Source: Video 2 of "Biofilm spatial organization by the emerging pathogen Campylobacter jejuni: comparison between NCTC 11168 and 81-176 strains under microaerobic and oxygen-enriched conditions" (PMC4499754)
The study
The authors grow biofilms of two C. jejuni strains without shaking, in BHI broth at 37 °C in clear-bottomed 96-well plates, and use confocal microscopy to compare their structure under low (5%) and raised (19%) oxygen.

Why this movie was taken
It is one of four movies made to look at cell behaviour at different positions in biofilms of the two strains after 48 h. From the text and file number this should be wild-type strain 81-176, in the middle part of the biofilm; the file has no caption or label to confirm this. Green is Syto 9, a cell-permeable dye that binds nucleic acids, so it stains cells and any extracellular DNA. Single panel, 37 frames, inverted confocal with a 40x water objective. Gas condition, frame interval and scale are not given for the movie (the paper's still stacks cover 375 × 375 µm in 512 × 512 pixels).

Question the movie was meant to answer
Do any cells move at this level of the biofilm, and if so which ones, how and where?

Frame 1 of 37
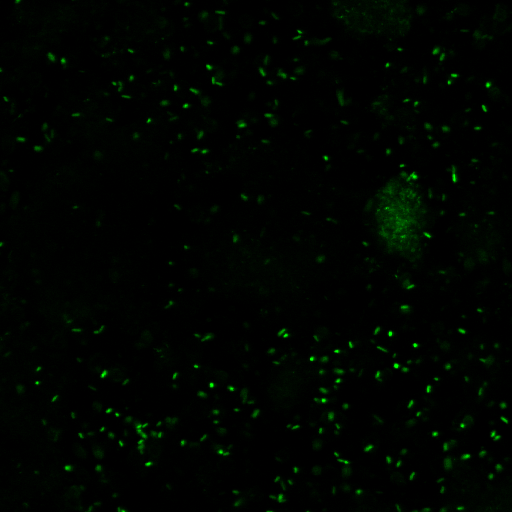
Campylobacter jejuni is a slender, curved bacterium driven by a flagellum at one or both poles; in other work its helical body and flagella let it swim through viscous mucus [PMC7332011], and flagella are also needed for it to attach and build biofilms [PMC4148357]. In a 48 h biofilm, cells are usually held by contacts with each other and by a matrix that can include extracellular DNA, yet some may stay free to swim. The movie tests which of these applies at this level, probably the middle of a wild-type 81-176 biofilm.

Here the population is open rather than tightly packed: Syto 9 marks mostly separate short rods at many angles, with small clusters and a sparsely occupied zone between two richer ones. Compact bright dots could be rods seen end-on or coccoid cells, a form known under unfavourable conditions [PMC6767375]. Blurred cells beside sharp ones show that bacteria occupy several depths. Two rounded, finely speckled masses, one only faint, bind the dye without resolving into rods, and a much fainter speckled haze lies within the sparse zone, so that zone is poor in cells but not empty. These may be aggregates of matrix, extracellular DNA and cell remains, but Syto 9 cannot separate these. One frame cannot tell tethered cells from swimmers, and staining does not prove viability.

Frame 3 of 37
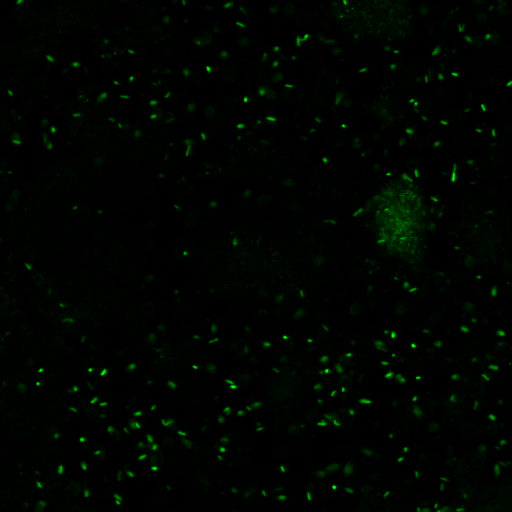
Most of the bacteria at this level are mobile: in the two rich zones, the rods are in new positions and at new angles in each successive frame, and many cannot be matched from one frame to the next. The large speckled mass stays in place, so stage drift is not the cause, and the rods share no obvious common direction, which argues against simple bulk flow. Flagellar swimming is the likely driver, with cells also moving in and out of the focal plane. Brownian motion could contribute, and without the frame interval neither speed nor paths can be read.

A minority hold still: a long rod beside the mass, possibly two cells end to end, a rod just below the mass, a compact bright cell in the lower rich zone and several dim rods in the sparse zone. These are probably tethered to matrix or are non-motile. Most rods at the mass's rim differ from frame to frame, suggesting brief visits, but one that arrives at its sparse-zone side is still there a frame later and may have docked. The core persists as a fixed scaffold. The sparse zone has not filled.

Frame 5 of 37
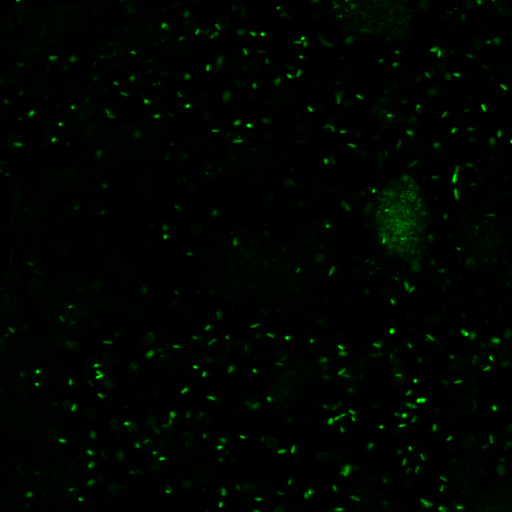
The 81-176 population keeps its two behaviours: most rods in the rich zones relocate again in both steps, while a minority keep their places among them. Because movers and stayers lie side by side in the same fluid, attachment or loss of motility probably separates them, rather than local flow.

The stayers are not rigidly fixed, which refines the earlier note. The long rod beside the mass tilts without leaving, two neighbouring rods below the mass close into a V, and a rod lodged at the mass's edge appears to turn in place. These cells are probably held by one end or by a soft matrix, free to pivot through Brownian jostling or their own flagella.

A few rods newly appear in the sparse zone, including a close pair, so that region can be entered, though it remains thinly populated. The speckled mass keeps its place and overall outline.

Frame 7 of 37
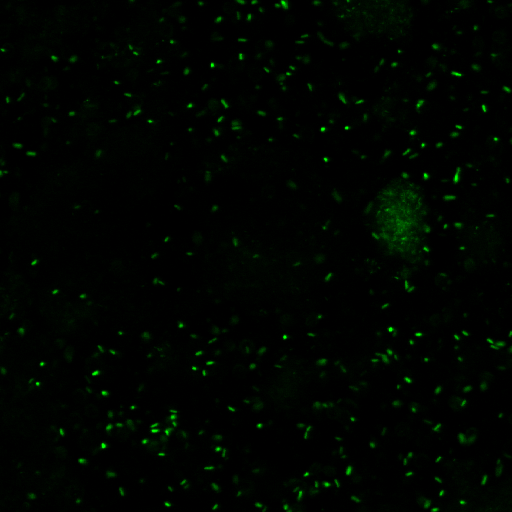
The stationary minority now splits into firmly held cells and loosely held ones, while most rods in the rich zones again relocate between frames. The dim rods in the sparse zone and the V-shaped pair below the mass barely shift. By contrast, a rod at the near edge of the sparse zone turns and slips about a cell length. Near the opposite margin, one of two compact cells creeps away while its partner stays, so the tether probably acts on individual cells.

Beside the mass, the long rod's lower neighbour lies upright, then oblique, then crosswise, while the upper rod remains. These are therefore probably two cells rather than one dividing cell; the lower one either pivots or has been replaced by passing rods.

A group of rods in the lower rich zone breaks up, suggesting a brief encounter rather than a stable microcolony. The mass persists with cells docked on two sides: the rod lodged at its sparse-zone edge swings outward by about a cell length and then keeps its place, while a cell at the opposite rim, blurred at first, stays within a cell length through all three frames.

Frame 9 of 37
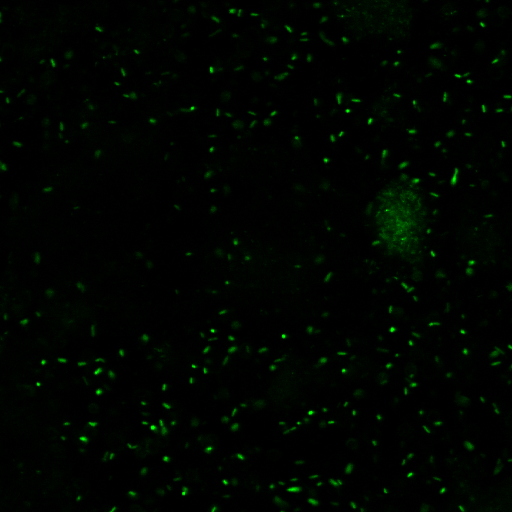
Held cells now appear as sites that mobile neighbours reach and leave. A fixed compact cell in the lower rich zone loses the partner that touched it and is alone again. The crosswise rod below the long rod slides away toward the mass by about a cell length per step, while the long rod only tilts, which confirms that the two were separate cells; so slow a departure looks more like creeping or drag than a swimming escape. At the mass itself, the rod at the sparse-zone edge and the cell at the opposite rim both stay, changing angle more than place, so docking there looks more likely.

Tethers seem to yield at times. At the upper edge of the lower rich zone, a few rods keep their places while a neighbour turns and creeps about a cell length over two steps, far less than the swimmers relocate. The V-shaped pair below the mass holds, then opens wider.

At the sparse zone's margin, a rod shortens to a bright dot, then lies as a blurred rod within about a cell length. It probably tipped end-on and shifted slightly in depth without leaving, so some dots are probably rods rather than coccoid cells.

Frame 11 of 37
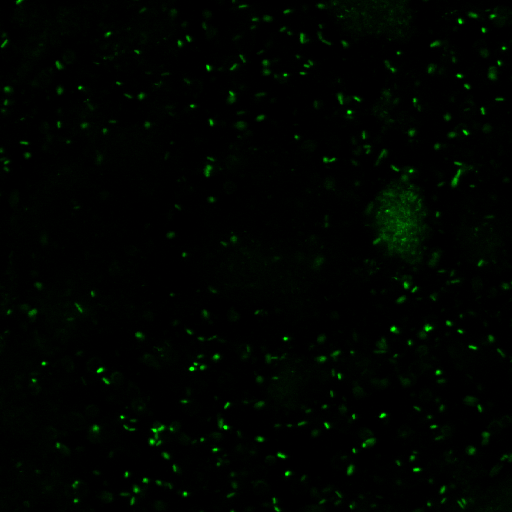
Held cells are again gathering neighbours, this time in larger groups, while most free rods keep relocating. The fixed compact cell in the lower rich zone has only loosely spaced neighbours, then sits in a knot of about five touching or nearly touching rods. Elsewhere, a held cell above the mass gains a partner, and a rod appears at the long rod's upper end. Cells that stick to each other or to shared matrix could do this; in other work, C. jejuni autoagglutination depends on flagella [PMC4519771]. The tight knot appears in a single frame, but its patch already held about three times the zone's average number of cells in both earlier frames, so chance crowding alone is a less likely explanation.

Pivoting continues: beside a bright rod that keeps its place, a neighbour turns from upright to oblique with little displacement. Near the knot, a bent pair keeps its shallow V over the last step, so its halves may be linked, possibly as daughter cells.

The mass persists, and the rod lodged at its edge remains. The sparse zone gains no lasting population.

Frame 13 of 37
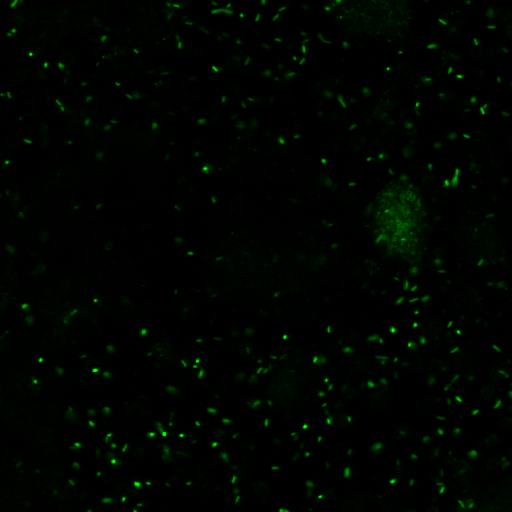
Contacts around held cells keep turning over, whereas some holding sites outlast their visitors. The knot in the lower rich zone stays compact for one more frame, though rearranged, then loosens to a few spaced cells. It therefore outlasted a single chance overlap, but not as a stable microcolony. The bent pair beside it can no longer be followed, so a lasting link between its halves is unsupported.

Above the knot, a small cell keeps its place while its cluster disperses, then has close neighbours again one step later, perhaps newcomers. Likewise, the long rod beside the mass loses the neighbour at its upper end, then gains one at its lower end. Repeated encounters through swimming could explain this, with weak adhesion or sticky matrix prolonging some.

Below the mass, the V pair and a third rod hold as two more rods appear nearby, so the matrix there may be locally retentive. Most free rods still relocate, and the sparse zone stays thinly occupied.

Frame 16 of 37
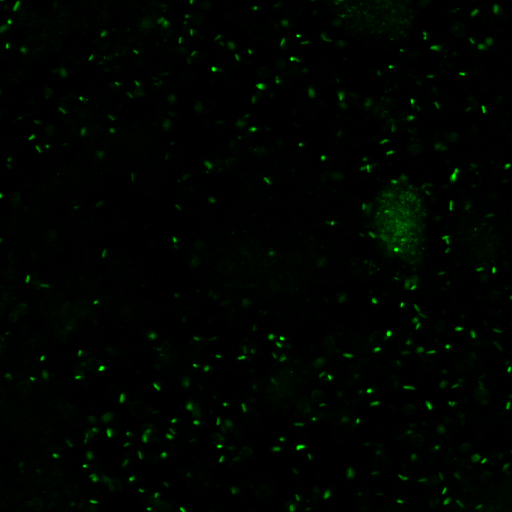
Retention now looks temporary for some cells and lasting for others, while most free rods keep relocating. A bright compact cell appears at the mass's lower edge and stays there for two successive frames, a new candidate for docking. Over the same step as it arrives, the rod that had stayed lodged at the mass's sparse-zone edge since early in the movie, the longest docking so far, leaves its spot, and a differently tilted rod lies just outside; it may have slipped outward or been replaced.

In the lower rich zone, a bright cell held beside a blurred neighbour through three frames then vanishes, leaving only a dim cell, so it probably detached or moved out of focus. Another bright cell creeps less than about a cell length, suggesting a yielding tether. A third stays put until the last step, when it shifts slightly among several gathered rods.

Below the mass, a small dim rod has not moved, and the V pair's place remains occupied while one arm turns and the other blurs, consistent with soft anchorage. The sparse zone gains visitors, but its dim rods stay fixed.

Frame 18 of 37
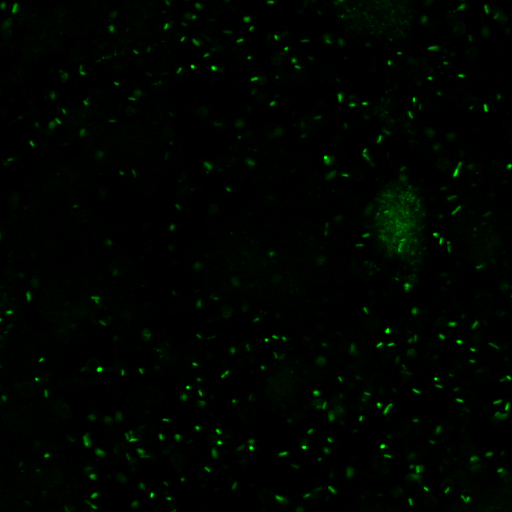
Held cells mostly stay anchored while free rods keep relocating, and one docked cell now seems to change orientation. The compact cell at the mass's lower edge remains for a third frame, then a longer, upright rod occupies almost the same spot. It probably was a rod seen end-on that tipped into the focal plane while attached at one pole, again making coccoid form an unsafe reading of bright dots; replacement by another rod is possible.

Anchorage elsewhere is soft. The long rod beside the mass tilts in place, and the V pair below the mass opens, then folds into a compact, blurred shape. At the opposite rim, a rod stays just outside the mass for two frames, suggesting loose retention.

Single held cells still collect neighbours: one at the sparse zone's margin gains a crossing rod, and another nearer the mass gains a blurred companion, possibly only overlapping in depth. The sparse zone's dim rods barely move, so retention there needs no dense cluster.

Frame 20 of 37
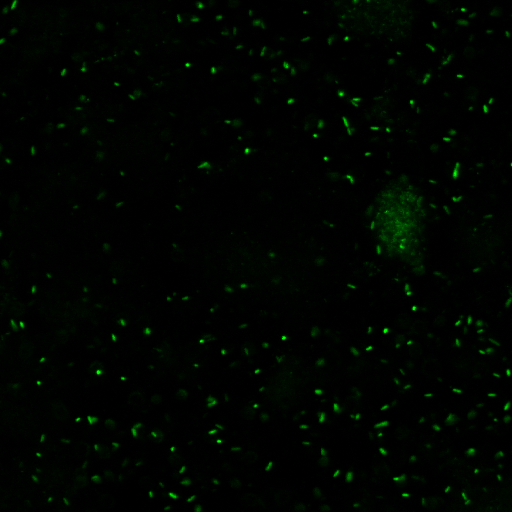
The cell docked at the mass's lower edge now gives firmer evidence of pivoting: having stood upright as a rod, it looks dimmer and oblique, then compact and bright again at nearly the same spot. One bacterium swinging on a tether, into and out of the focal plane, explains this more simply than successive replacements.

On the mass's sparse-zone side, two rods just outside the rim seem to move inward over both steps and finish upright along its edge. They may be caught by sticky matrix, though two swimmers passing by cannot be excluded.

The V pair below the mass unfolds almost end to end, and a blurred cell beneath it sharpens in place, so held cells also shift in depth. In the lower rich zone, a loose group near a fixed dim rod keeps its arrangement over the last step while members turn slightly, indicating retention without tight packing. Most other free rods relocate again.

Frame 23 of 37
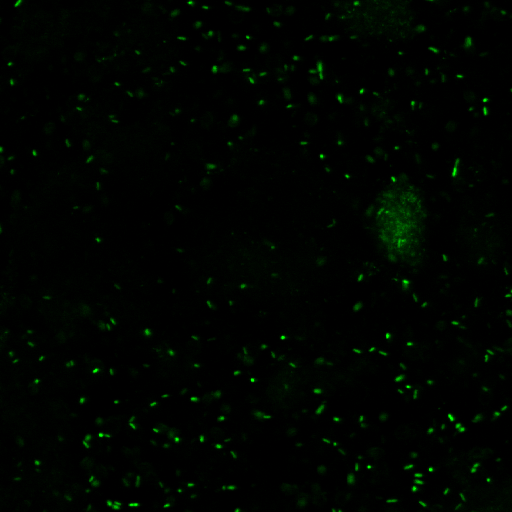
The mobile population now offers a followable swimmer. Above the mass, an unusually long, two-part rod, about three times the usual cell length and so recognisable from frame to frame, advances roughly one of its own lengths per step for three steps (about 12–17 µm each, if the paper's scale applies). It keeps almost a straight line away from the lower rich zone and roughly along its axis. Such persistence in so large a body favours flagellar propulsion over Brownian jostling; its shape suggests a dividing cell or an end-to-end pair.

Below the mass, retention can also build. A fixed small rod keeps a newly arrived neighbour for three frames, and a blurred cell on its other side sharpens, making a loose row of three. Nearer the mass, a new pair likewise persists just below the V pair's place. Farther down, a rod creeps steadily about a cell length, consistent with a yielding tether.

Of the two rods at the mass's sparse-zone rim, one is gone but the other stays: it slides along the edge, then keeps one place and angle for two frames, as a captured cell would. The cell docked at the lower edge is upright again, supporting pivoting, and a compact cell holds at the opposite end for two frames.

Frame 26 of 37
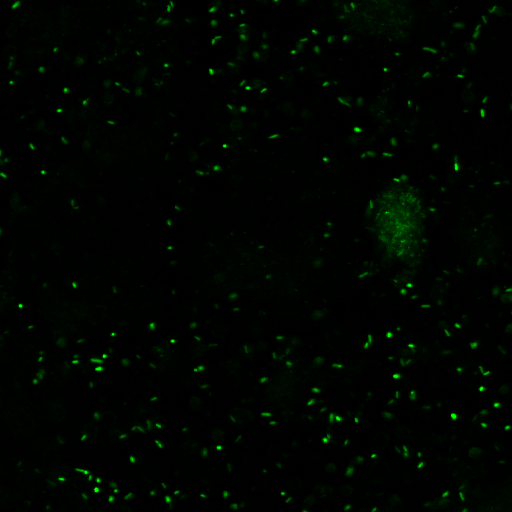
Retention again outlasts company: single cells stay anchored while the groups around them come apart. In the lower rich zone, one bright rod sat among several others, most of which left within two steps; it remains alone and now looks compact, probably tipped toward end-on. Nearer the mass, another held cell loses three close neighbours in one step, although a dim rod beside it keeps its place and later forms a V with a newcomer. Swimming away from weak contacts would explain this, with firmer tethering of individual cells.

Below the mass, the newer pair holds: one member shrinks to a bright dot, then lies crosswise, as expected for a rod pivoting on a soft anchor. Just above it, at the old V pair's place, a compact cell and a blurred partner persist, probably the same two cells turned end-on. At the mass's sparse-zone rim, the captured rod becomes a compact dot for two frames before leaving that spot. The cell docked at the lower edge tilts the opposite way, then dims and shifts outward, so its hold may be failing.

In the sparse zone, two rods near a fixed one remain nearby over successive frames, so visitors can be retained there. The long swimmer's run ends: it slips back slightly, then is no longer seen.

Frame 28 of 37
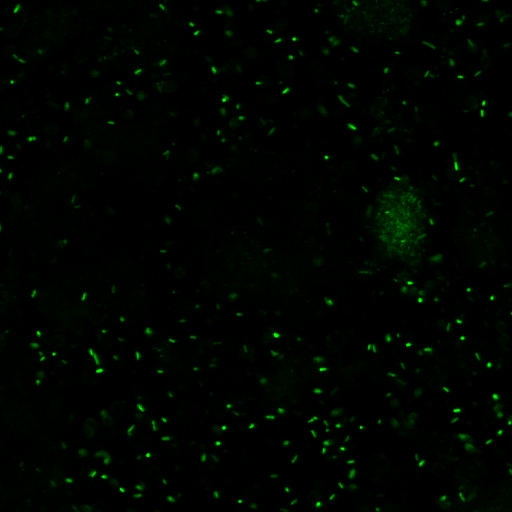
Retention favours sites as well as single cells: company builds around some anchored bacteria while most free rods still relocate. Just below the mass, at the old V pair's place, a bright compact cell and its blurred neighbour persist, and further cells join them by the last step. In the lower rich zone, a few spaced cells become a loose group of about ten. Swimmers slowed by contact or matrix could explain this, though chance encounters may too.

Anchored cells keep swivelling. In a pair farther below the mass, two rods pass from nearly end to end to side by side in one place, so they probably pivot separately. In the lower rich zone, a bright compact cell becomes lobed, then a flat rod less than a cell length away, as expected if one loosely tethered rod tipped into the focal plane.

Anchorage also fails or shifts in depth. The cell long docked on the mass's lower edge, already dim, can no longer be seen there, and a bright rod below the swivelling pair only tilts, then disappears, leaving dim rods nearby. In the last frame a new rod lies at the mass's rim on the side away from the sparse zone. The mass's core and the sparse zone's dim V persist.

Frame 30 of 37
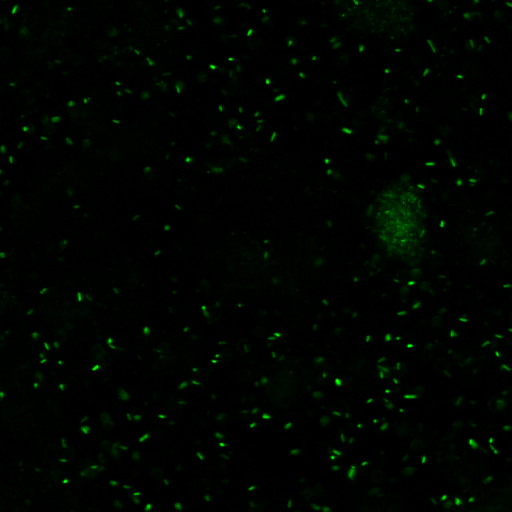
Retention again proves local and reversible: companions leave some held cells while a loose cluster gathers around others, and most free rods still relocate. Just below the mass, the bright cell at the old V pair's place stays put as a flat rod beside its blurred neighbour, but the cells that had joined them are gone, with two rods now a few cell lengths farther out. At the mass's rim, on the side away from the sparse zone, the newly arrived rod stays and turns slightly, a new docking. The group of about ten in the lower rich zone thins, although the bright rod at its base remains.

The side-by-side pair below the mass becomes a single upright rod, about a cell length nearer the mass for two frames; its partner probably detached or left focus. Beside it, three cells hold, the smallest leaning into its neighbour and then back, as a pivoting tether would allow.

Just below, two rods creep less than a cell length per step and several others join them, so soft matrix or weak adhesion may be slowing arrivals. Three long rods near or above the mass only tilt in place. In the sparse zone, the dim V loses one arm, so even its quiet cells are not permanently fixed at this depth.

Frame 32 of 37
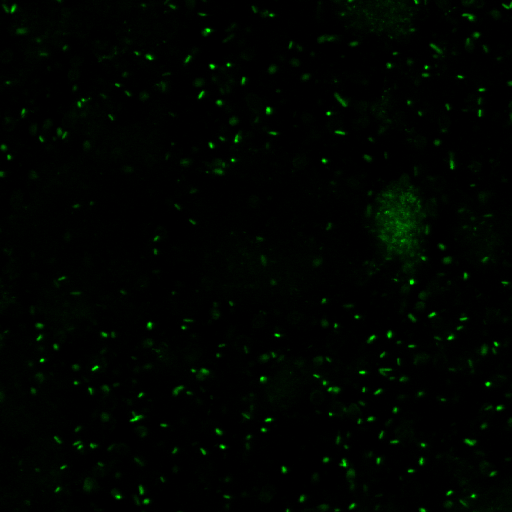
The population continues to exchange mobile cells around a more durable set of anchored ones. Just below the mass, the bright bacterium at the old V pair's place goes from a flat rod to a compact, bright form in one place, a swivel consistent with a single tether, perhaps at one pole. The rod docked at the mass's rim, away from the sparse zone, also keeps its place.

Farther below the mass, a row of four cells, including the upright rod, holds through both steps with only small turns and shifts. Under it, three rods hold or creep less than a cell length. One has a V-forming partner that is missing for one frame and then present again, so the partner may have tipped out of focus or been replaced. By contrast, a knot of rods that gathers beside them in one step has dispersed by the next, so proximity alone does not ensure retention.

In the sparse zone, a held rod gains a neighbour that stays for two frames. Retention can therefore begin there too, and the scarcity of cells may reflect few arrivals rather than an inability to hold them.

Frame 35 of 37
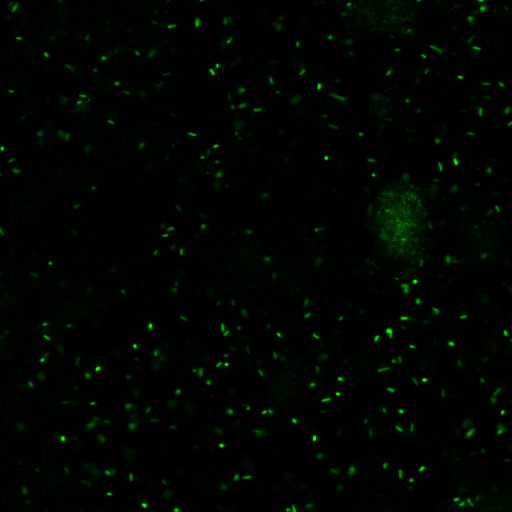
Retention builds around a few anchored bacteria, now including some in the sparse zone, while most free rods still relocate. Just below the mass, the bright cell at the old V pair's place stays compact, its blurred neighbour sharpens and another rod joins them for two frames. At the mass's lower rim, bright cells that arrive are gone a step later, but a dimmer rod among them stays for three frames, so some arrivals are held and others are not.

Farther below, the row of held cells persists. A rod just under one of them lies closer in each frame and finally appears to touch it, forming a bright, bent pair. If it is one cell throughout, a slow approach ending in contact suggests weak adhesion or drag from matrix; overlap in depth could look the same. The long rod beneath loses its V partner yet barely moves, so its hold does not depend on that neighbour.

In the sparse zone, two rods become a loose group of about six. This supports the idea that arrivals, rather than holding capacity, limit numbers there, though this group may be transient.

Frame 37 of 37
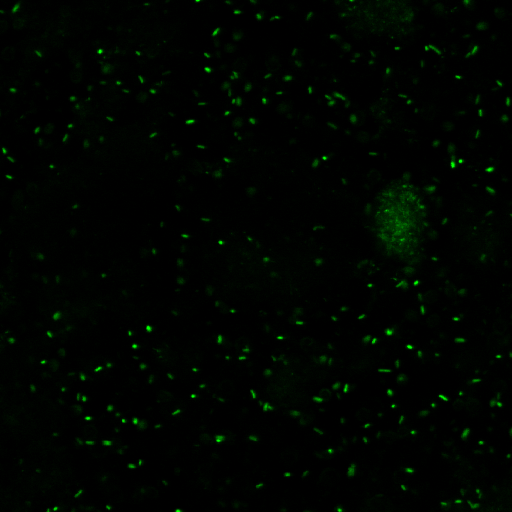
The 81-176 population ends as it began, with most rods in the rich zones relocating at each step around a durable anchored minority. Just below the mass, the bright cell at the old V pair's place stays while its companions rearrange; that spot has been occupied since the first frame. Farther below, the row of held cells persists and the long rod only tilts.

The bent pair does not last: the compact cell that was already held there remains alone, so the apparent capture was brief contact or overlap in depth. The sparse zone's group of about six also spreads and thins, though a few members and the older dim rods stay. It was a passing gathering, but those residents show that the zone can hold cells.

Overall, this level contains both mobile and tethered bacteria, the latter free to swivel and briefly collecting neighbours. Flagellar swimming with weak adhesion or soft matrix probably explains this; one long rod's straight run earlier supports swimming, but without a frame interval or non-motile control, the share owed to Brownian motion stays open.

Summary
The wild-type 81-176 biofilm at this level is an open community of mobile rods around an anchored minority. Syto 9 shows no packed sheet: from frame 1, separate cells fill two rich zones around a sparse one, with two speckled masses and a fainter speckled haze inside the sparse zone. Most rods in the rich zones take new positions and angles at each step, with no shared direction. Beyond chance, about 36% of detected cells have a cell within roughly 3 µm of the same place in the next frame (if the paper's scale applies), 13% after eight frames and 6% after thirty, so holding is graded and mostly temporary. The most durable include the long rod beside the main mass, a compact cell at the sparse zone's margin, a dim rod within that zone, and a spot just below the mass that is occupied in every frame. Held cells tilt and swivel, as the rod docked on the mass's lower edge does in frames 15–25 before fading from view. Neighbours gather and leave (frames 11–13, 26–30, 35–37), though one patch of the lower zone is crowded in most frames up to about 16. Swimming plus weak adhesion or soft matrix probably explains this.

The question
The movie answers this partly. Cells clearly move: most rods in both rich zones relocate throughout, while neighbouring cells and the main mass keep their places, which argues against drift or bulk flow. A minority only pivot or creep, around the mass, in the rich zones and in the sparse zone. In two denser movies of the set almost no cell is in place a frame later, whereas in a fourth, filled with granular material, most objects stay, so this level lies between. How most cells move is unresolved. The best evidence for flagellar swimming is one long two-part rod that runs almost straight, about its own length per step, from frame 19 to 23. The unknown frame interval prevents speed measurement or exclusion of Brownian motion for the rest, and level and strain are inferred, not labelled.

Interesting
1. The sparse zone has about a third of the rich zones' cell density, yet its cells stay more often: 48% are matched a step later, against 42% and 30% in the rich zones, and about 19% after thirty frames, against 6% and 3%. Few arrivals, not poor holding, may limit numbers; the speckled haze there may be matrix that excludes or slows cells. I am confident of the pattern, not the cause. Z-stacks, matrix stains and diffusing beads would test this.

2. Some anchored rods swivel between flat and compact forms (frames 17–21 on the mass, 28–32 just below it), suggesting attachment at one pole; some bright dots would then be rods end-on, not coccoid cells. I am moderately confident, since replacement could mimic this. Fast imaging with labelled flagella, including paralysed-flagellum and flagella-less mutants, would show where cells attach and whether the motor turns them.

3. The main speckled mass keeps its core and outline while rods dock around it for many frames (sparse-zone edge 2–14, lower edge 15–25, opposite rim 4–9 and 28–36), alongside brief visitors. It may be an extracellular DNA or debris scaffold offering attachment. Its persistence is clear, its composition and role speculative. DNase treatment, a cell-impermeant DNA dye and dwell times at the rim versus elsewhere would test this.

